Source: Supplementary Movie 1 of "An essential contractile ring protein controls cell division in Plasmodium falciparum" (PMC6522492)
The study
The authors study PfCINCH in blood-stage malaria parasites, which grow and divide inside human red blood cells. In the line PfCINCH-smV5-Tet, the protein is tagged and its translation depends on the drug anhydrotetracycline (ATc): with ATc it is made, without ATc it is reduced.

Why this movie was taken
It is the [+]ATc (PfCINCH made) set of a live-imaging experiment on late-stage parasites (schizonts). Schizonts were purified at about 44 h after invasion and incubated with compound 1 (C1, a reversible inhibitor of parasite protein kinase G), then washed into medium with or without C1. Left panel: [+]ATc [+]C1, C1 kept. Right panel: [+]ATc [-]C1, C1 washed out. Transmitted light (DIC), no fluorescent marker. The methods give 1 frame per second for 15 min, starting 10 min after the wash; conditions were recorded one at a time. A counter is printed at the top left of each panel (unit not printed). The right panel is black by the last frame, where the left counter reads 929. Scale bars 50 µm.

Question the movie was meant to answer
What do the infected cells do during the recording, and does it differ between the two panels?

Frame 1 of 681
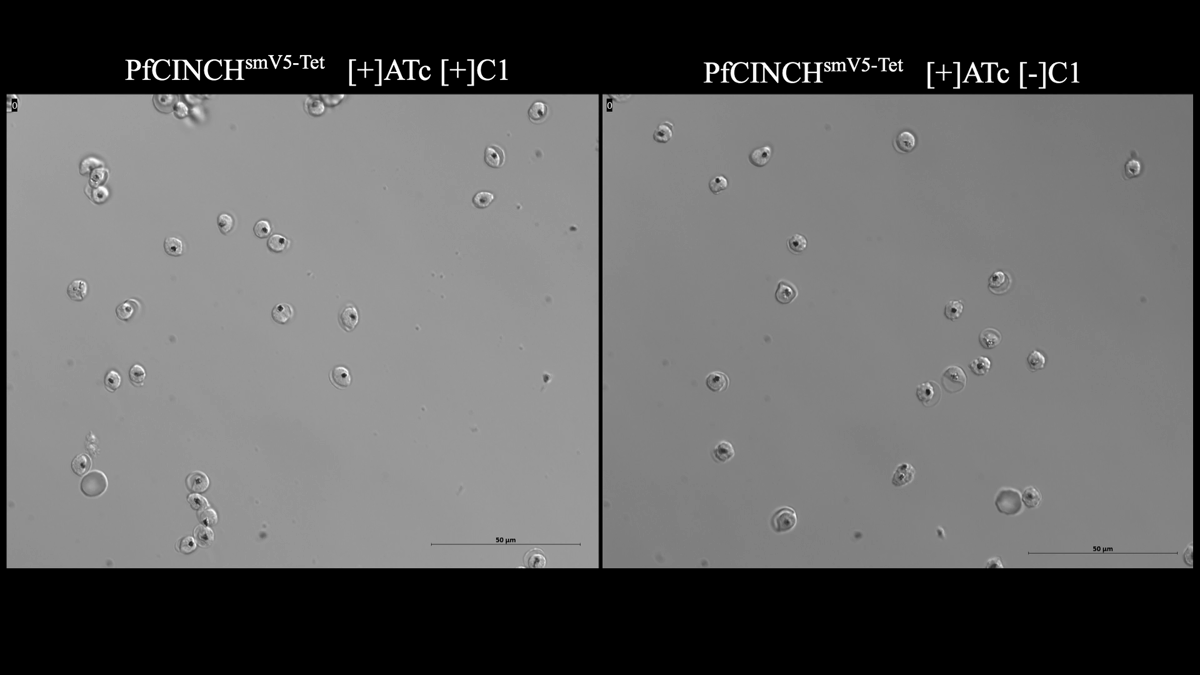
Each infected red blood cell here holds a schizont: a parasite that has replicated its nuclei and is dividing into daughter merozoites inside a parasitophorous vacuole, itself enclosed by the host cell membrane. PfCINCH belongs to the basal complex, a ring that other work links to the constriction separating each merozoite from its siblings. With ATc the protein is made, so segmentation should be able to finish. Release then normally depends on protein kinase G, which triggers discharge of the protease SUB1. The vacuole membrane breaks, followed by the host membrane, and merozoites escape. C1 holds schizonts just before this step, so washing it out tests whether they can complete egress.

At counter 0, the schizonts in both panels are largely intact and still look arrested. Most carry one compact, dense focus of hemozoin, the crystallised waste of haemoglobin digestion, and the parasite nearly fills its host, leaving in some cells only a crescent or rim of red cell around it. Several parasites look lumpy, consistent with packed merozoites, though DIC cannot confirm complete segmentation. A smooth, pigment-free cell in each panel is probably an uninfected red cell. No burst cluster of merozoites is evident after washout, even though about 10 minutes have probably already passed, so any release should still lie ahead.

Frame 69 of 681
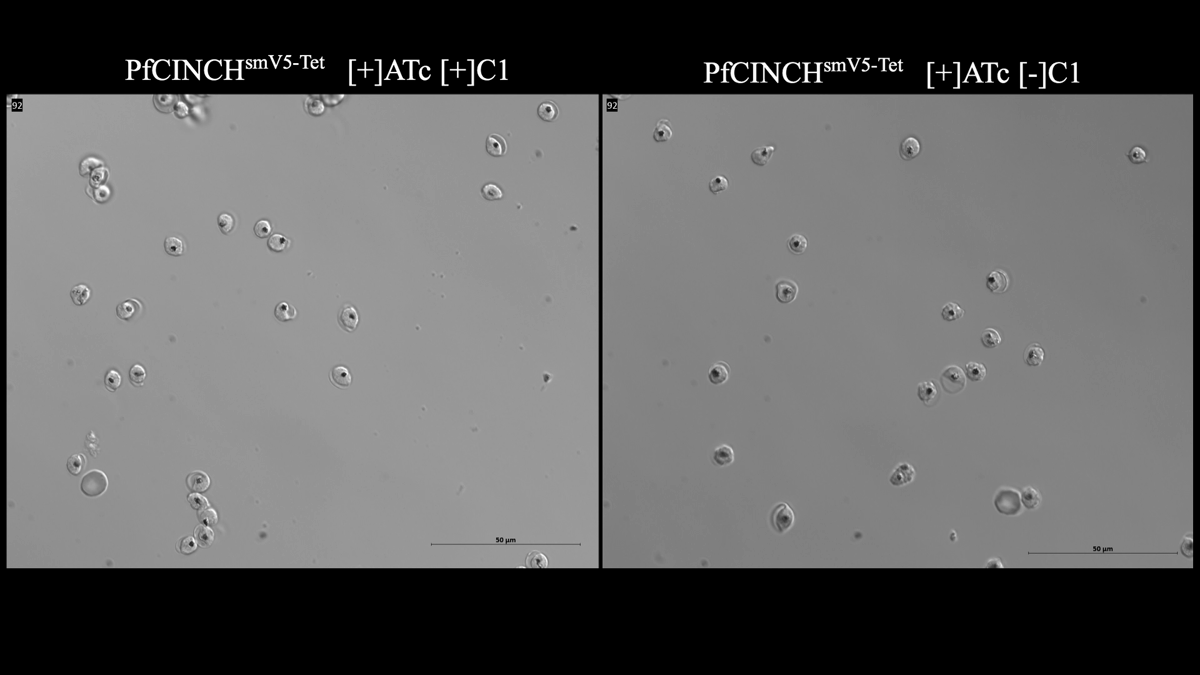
Schizonts in both panels stay unruptured through counter 92. If the counter is in seconds, that is roughly 11 to 12 minutes after washout. No host cell collapses, and no merozoites scatter from a cell that was intact at the start. With C1 kept, this fits the continued block of protein kinase G. After washout, the kinase may already be active again, but in other work the steps from SUB1 discharge to membrane rupture take many minutes, so silence this early does not show that release has failed.

What changes is mostly orientation. Loosely attached cells drift and rock, so the pigment and the surrounding rim of host cell are seen from new angles, including in the washout cells. In one C1-treated cell, pigment that began as a clumped streak looks more scattered; the cell has probably rolled, although loose hemozoin crystals moving inside a less healthy parasite could look the same. Neither panel shows a clear step toward egress yet.

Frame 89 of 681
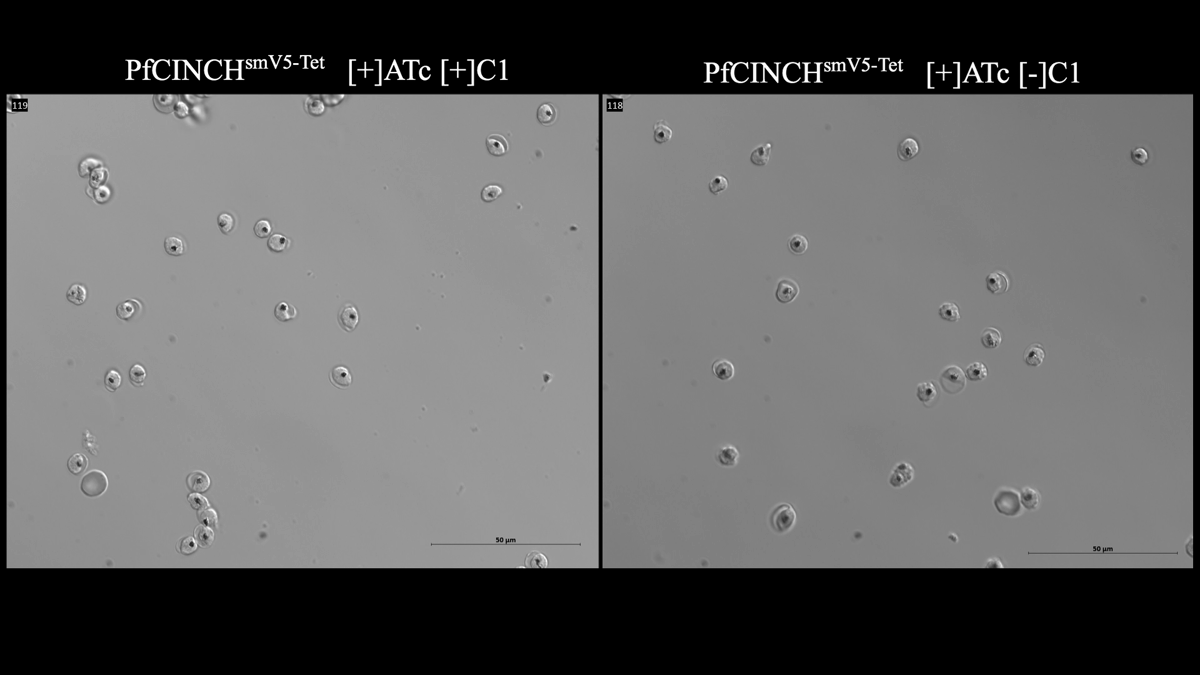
Schizonts in both panels stay closed through counter 119 on the left and 118 on the right. No host cell bursts and no merozoites disperse, so the washout cells still cannot be told apart from the C1-held ones. If the counter is in seconds, this is only about 12 minutes after washout. Cells freed from C1 may already be running the internal steps after protein kinase G reactivates, such as SUB1 discharge and vacuole breakdown, but DIC gives no clear sign of them here.

The C1-treated cell with scattered pigment keeps changing its appearance while it drifts slightly, whereas its settled neighbours keep their pigment in place. That favours rolling, but its hemozoin remains in several clumps from each angle, so it may also be less consolidated than in the other schizonts. A few washout cells likewise shift and turn with their outlines intact, which fits passive movement of loosely attached cells better than egress.

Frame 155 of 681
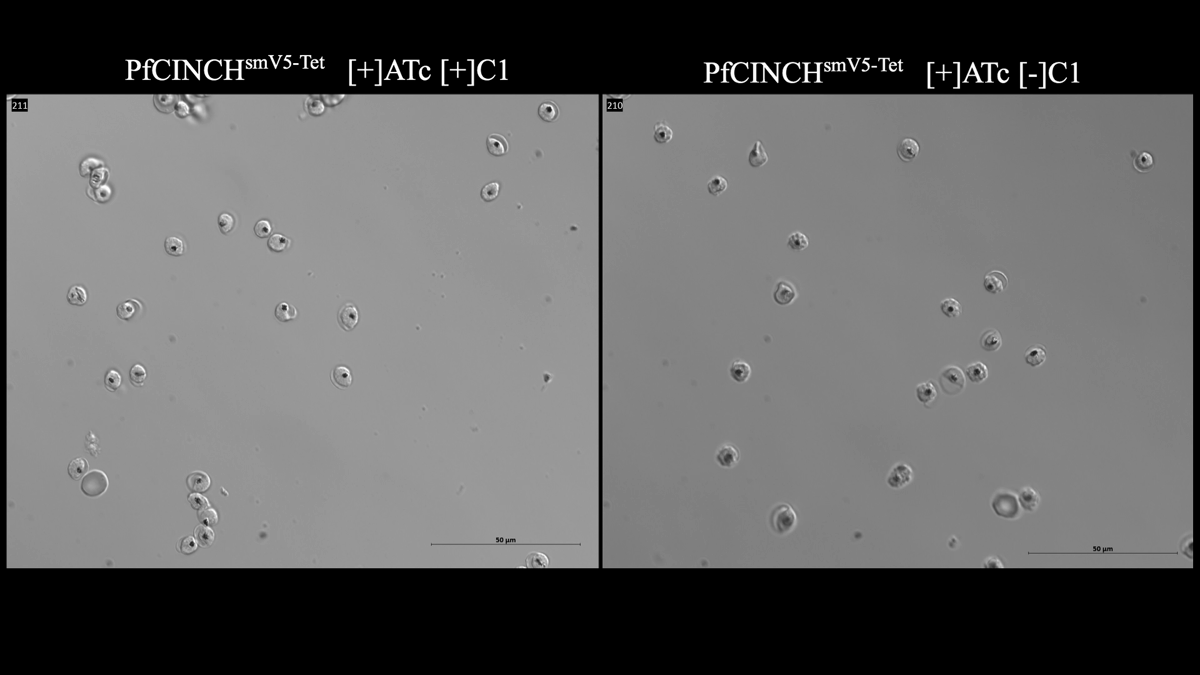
Schizonts in both panels remain closed through counter 211 on the left and 210 on the right, about 13 to 14 minutes after washout if the unit is seconds. With C1 kept, the parasites hold their shape and pigment position almost unchanged, as expected if protein kinase G stays blocked.

The washout cells are more restless, but none releases merozoites. One schizont that had shown a smooth rim of host cell gradually drifts and takes on a knobbly outline around its central pigment, and another exposes a clearer arc of host membrane beside its lumpy parasite. Vacuole breakdown could let merozoites press against the host membrane like this, but rolling would also bring a different side into view, and the cells' movement favours it. Several washout schizonts were already knobbly, more so than most C1-held ones, so the earlier statement that the two sets cannot be told apart was too strong; a difference in field or focus could contribute.

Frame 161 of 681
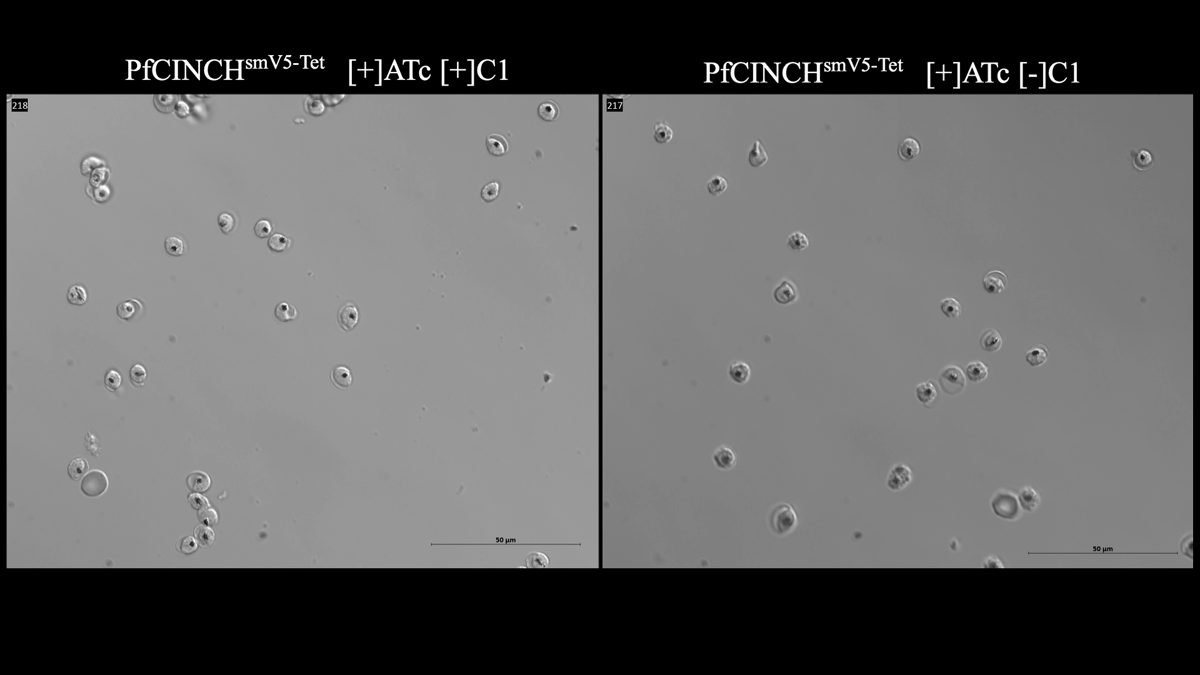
Schizonts in both panels stay closed over these seven counter units. No host cell ruptures and no merozoites disperse, so the washout cells have not visibly passed the final membrane-breaking step. The C1-held cells are essentially unchanged.

The washout schizont with the clear arc of host membrane helps with the question left open earlier. Its arc swings from the side toward the top as its pigment swings the same way around the opposite side. The parasite and its host cell are therefore turning largely together, which supports rolling over vacuole breakdown for this cell. The angular washout cell nearby also changes profile, its flattened edge now appearing as a single peak; it has probably turned too, though a deforming host membrane could look similar.

The knobbly schizonts around them keep their lumps and central pigment in place, consistent with packed merozoites still confined. DIC cannot show whether their vacuole membranes remain intact.

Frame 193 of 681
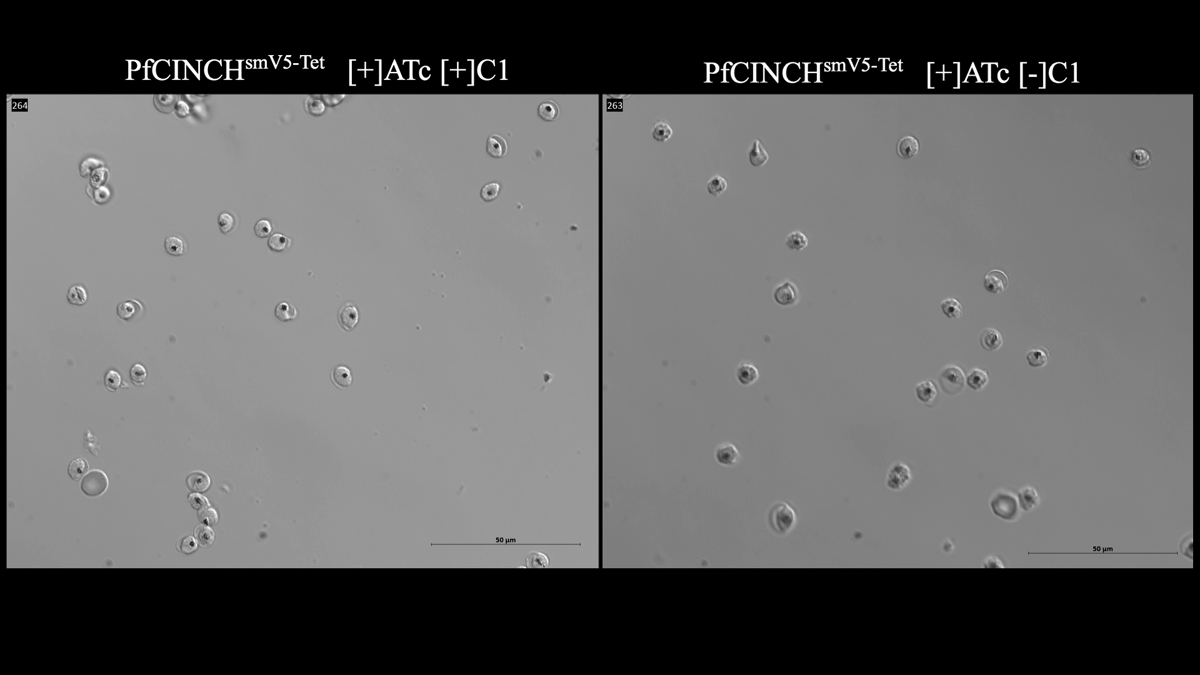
Schizonts in both panels are still closed at counter 264 on the left and 263 on the right, a little over 14 minutes after washout if the unit is seconds. The C1-held parasites keep their shape and pigment position, consistent with continued block of protein kinase G.

The washout cells remain mobile but intact. The knobbly schizont beside the large pale infected cell briefly shows pointed bumps on its far side, then looks rounded again, with its pigment still compact and no merozoite lost. A rupture would not reverse like this, so the lumpy cell has probably turned, although movement of packed merozoites against a slack host membrane is possible. A nearby schizont's streak of hemozoin shortens to a more compact spot, as if viewed closer to end-on, and another knobbly cell drifts about 3 µm without changing form. None of this shows that the final steps of egress have begun, though earlier steps could be under way unseen.

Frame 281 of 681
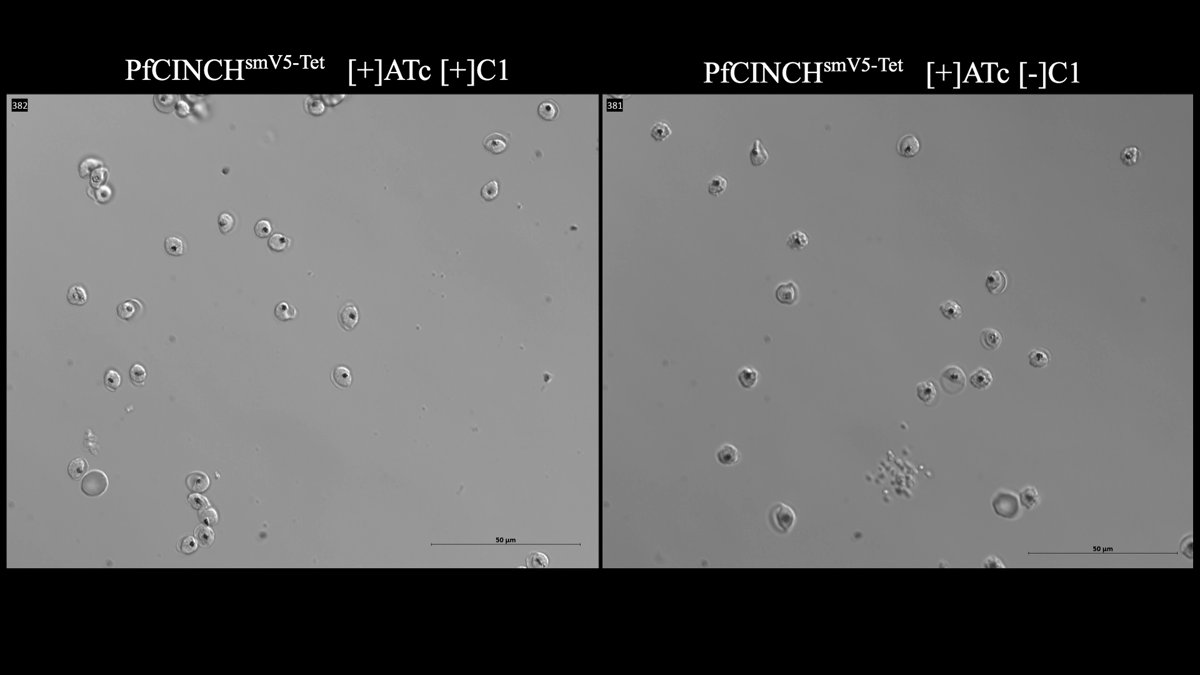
One washout schizont completes egress, the first clear release in the movie. With C1 gone, protein kinase G has probably reactivated and started the SUB1 protease cascade that dismantles the vacuole and host membranes.

This cell is larger than its neighbours and holds two separate hemozoin foci, so two schizonts probably share one red cell. Its lumpy contents look sharply granular from about 284, but the whole field refocuses then, so that is not a step of egress by itself. The outline does round up, from irregular to nearly circular by 336, as expected if the vacuole is swelling. At 342 a bulge forms on one side, by 350 hemozoin pushes out there, and by 355 the host cell is open. Merozoites then span about 17 µm, and 23 µm by 369. If the unit is seconds, rupture took under 15 seconds, about 16 minutes after washout. Opening at one place first fits a local tear in the host membrane; in other work, recoil of that membrane then drives the scatter.

The many separate merozoites show that segmentation was largely finished here, consistent with PfCINCH being made. The other washout schizonts remain closed, and no C1-held cell ruptures, as expected if the kinase stays blocked.

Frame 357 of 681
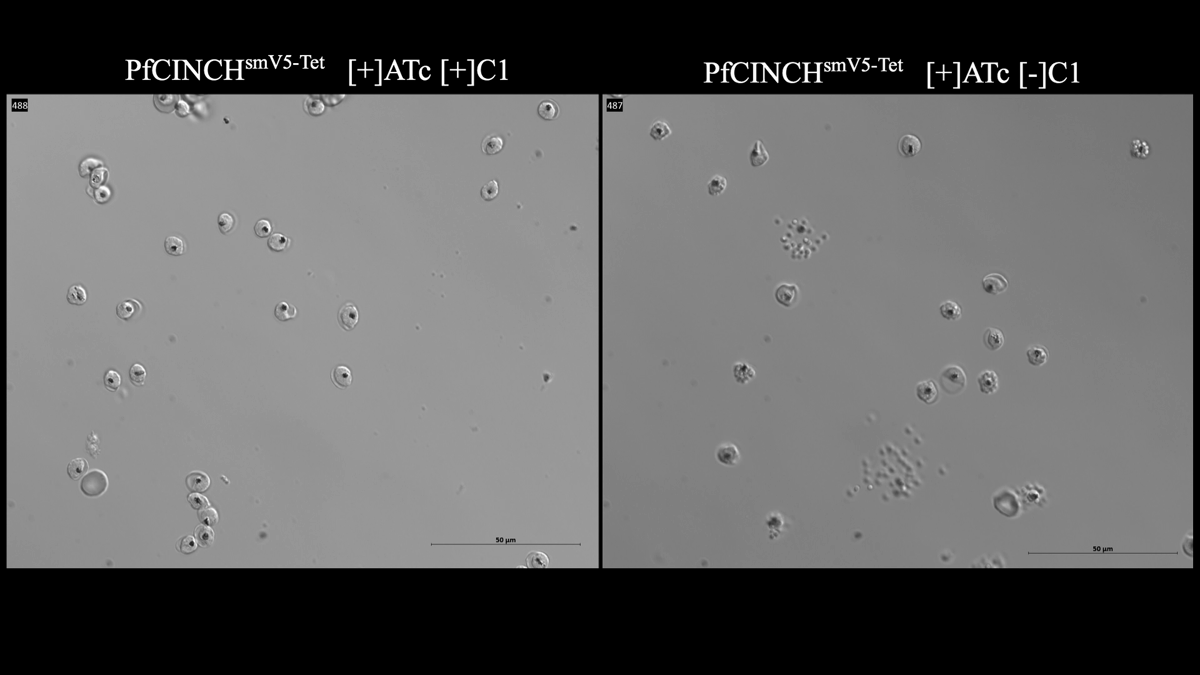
Egress is now spreading through the washout cells, as expected if the PKG block has lifted in most of them but each reaches rupture at its own time. A second schizont rounds into distinct grains and opens between counters 448 and 454, about 17 minutes after washout if the unit is seconds. By 487 its merozoites cover roughly 14 by 19 µm, with the hemozoin left among them, probably in the residual body. A schizont at the field edge opens between about 454 and 468, and the one beside the uninfected red cell between 481 and 487. The first cluster widens only slowly, consistent with passive drift after the burst.

The schizont with a broad host-cell crescent shows the steps before release. Between 427 and 435 the crescent disappears and the cell becomes one round body with grains inside. It holds this form until 459, then shrinks around its pigment by 468 and has merozoites outside by 473. In other work the vacuole swells while the host compartment shrinks before egress (PMC3564835), and merozoites suddenly become more visible when the vacuole breaks (PMC8167364), so this cell has probably passed both stages.

Two other schizonts turn from angular or lumpy into clusters of distinct grains yet stay compact, one from 448 to 487. That favours loosened merozoites still confined by the host membrane over mere rolling. No C1-held cell ruptures.

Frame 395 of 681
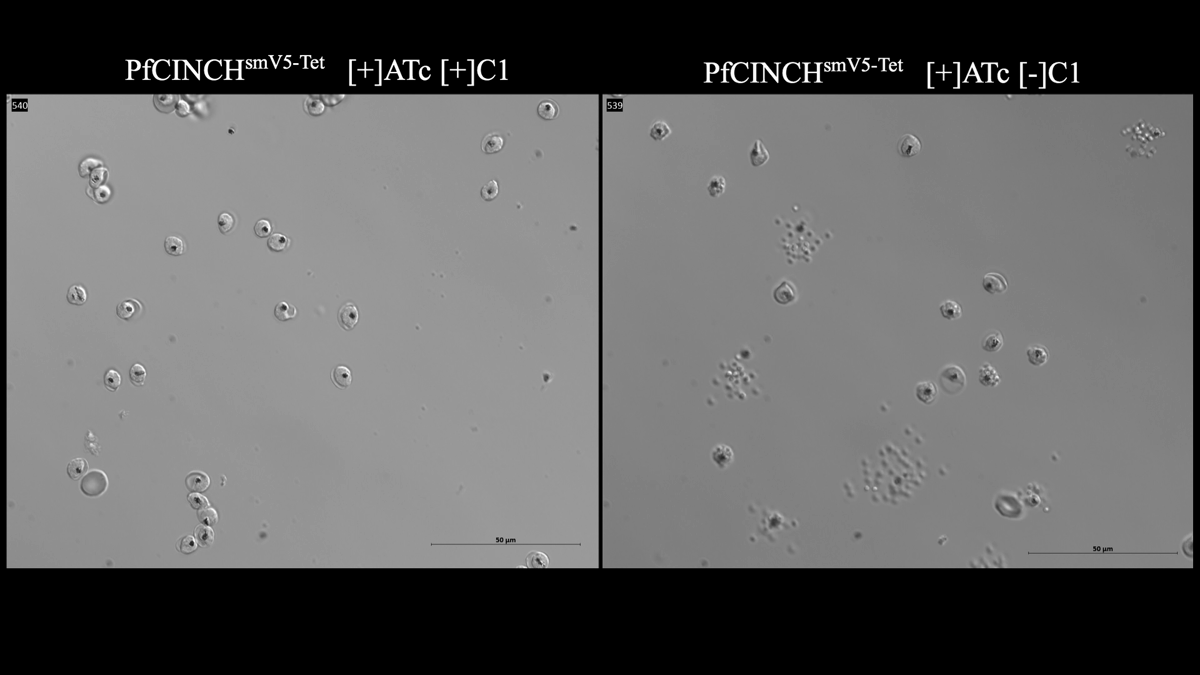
Egress continues asynchronously in the washout cells, fitting a shared release from the PKG block followed by a variable delay to rupture. The granular schizont near the angular infected cell opens between counters 487 and 492, after about 40 units in the granular state. By 539 its merozoites span roughly 17 µm, with a dark hemozoin ball, probably the residual body, beside them. Waste is thus separating from daughters that appear individually divided. The former crescent cell, already open, sheds merozoites more gradually, a few at 487 and a wider ring by 500.

A third, compact and grainy until 506, disperses by 514. Its sequence supports loosened merozoites being held briefly before the final host barrier fails. Two still-closed schizonts become rounder and more granular by 539, probably approaching that state. Others, including the remaining cell with a clear host crescent, show no such transition.

The uninfected red cell, now with freed merozoites at its side, abruptly changes shape: between 525 and 533 its outline contracts, and it becomes oval, with an elongated dimple, by 539. In other work merozoites deform red cells on contact (PMC4344246), so contact is the likely cause, though tilting could also change this outline.

No C1-held schizont ruptures through 540, so the contrast remains consistent with PKG-dependent egress, about 19 minutes after washout if the unit is seconds.

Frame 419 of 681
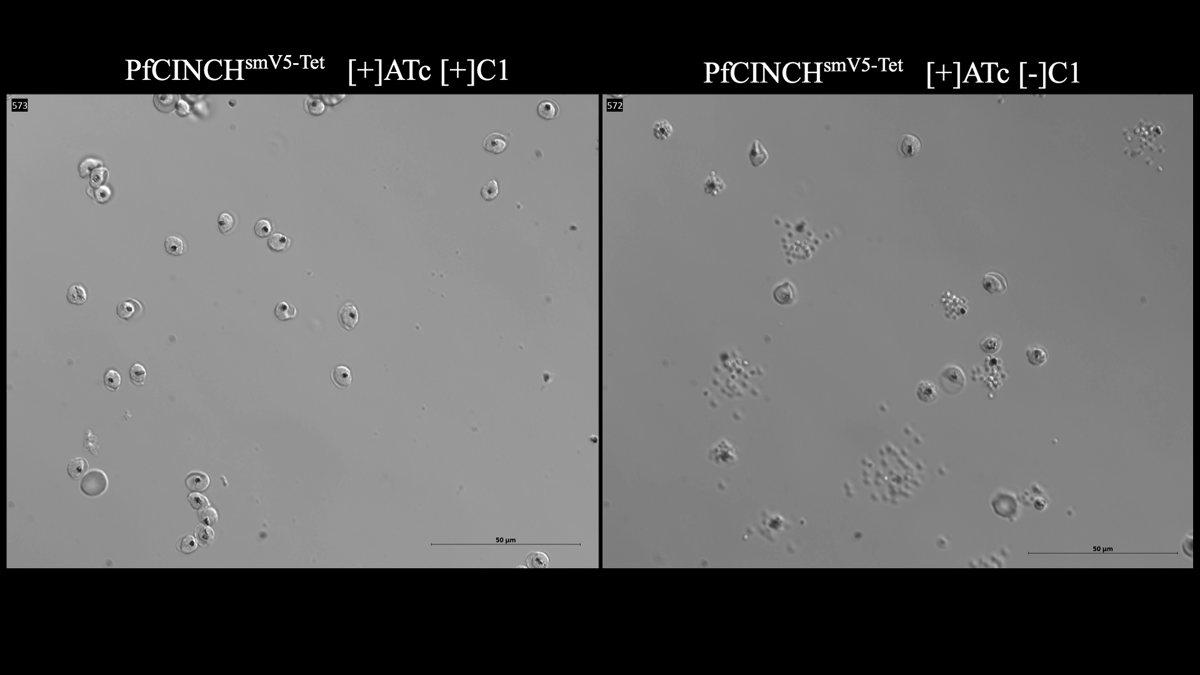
Washout schizonts keep passing the last egress step one by one, and two that had turned granular now open, supporting granularity as a sign of merozoites loosened just before release. The one beside the pale infected cell begins spreading between counters 539 and 547. By 572 its merozoites cover about 15 µm, with the dark hemozoin ball near one edge, probably in the residual body. A neighbour stays compact through 566, then opens into distinct merozoites by 572, its pigment also at the edge. Two other knobbly schizonts become ragged from about 559 and are opening gradually, and one near the pointed schizont turns granular at about 566 while still closed.

Released merozoites also reach a new host cell. The uninfected red cell is most elongated at 547. At 552 a body of merozoite size meets its rim, and by 572 it has moved along the rim while the red cell becomes rounder again, about 15% smaller in outline than before. Merozoite contact probably causes this; in other work strong deformation often precedes invasion (PMC4344246), but no entry is visible here.

The washout cells that still look smooth, with pale host cell around the parasite, do not respond; they may be too immature for PKG reactivation to trigger egress. No C1-held schizont ruptures through 573, consistent with the continued PKG block.

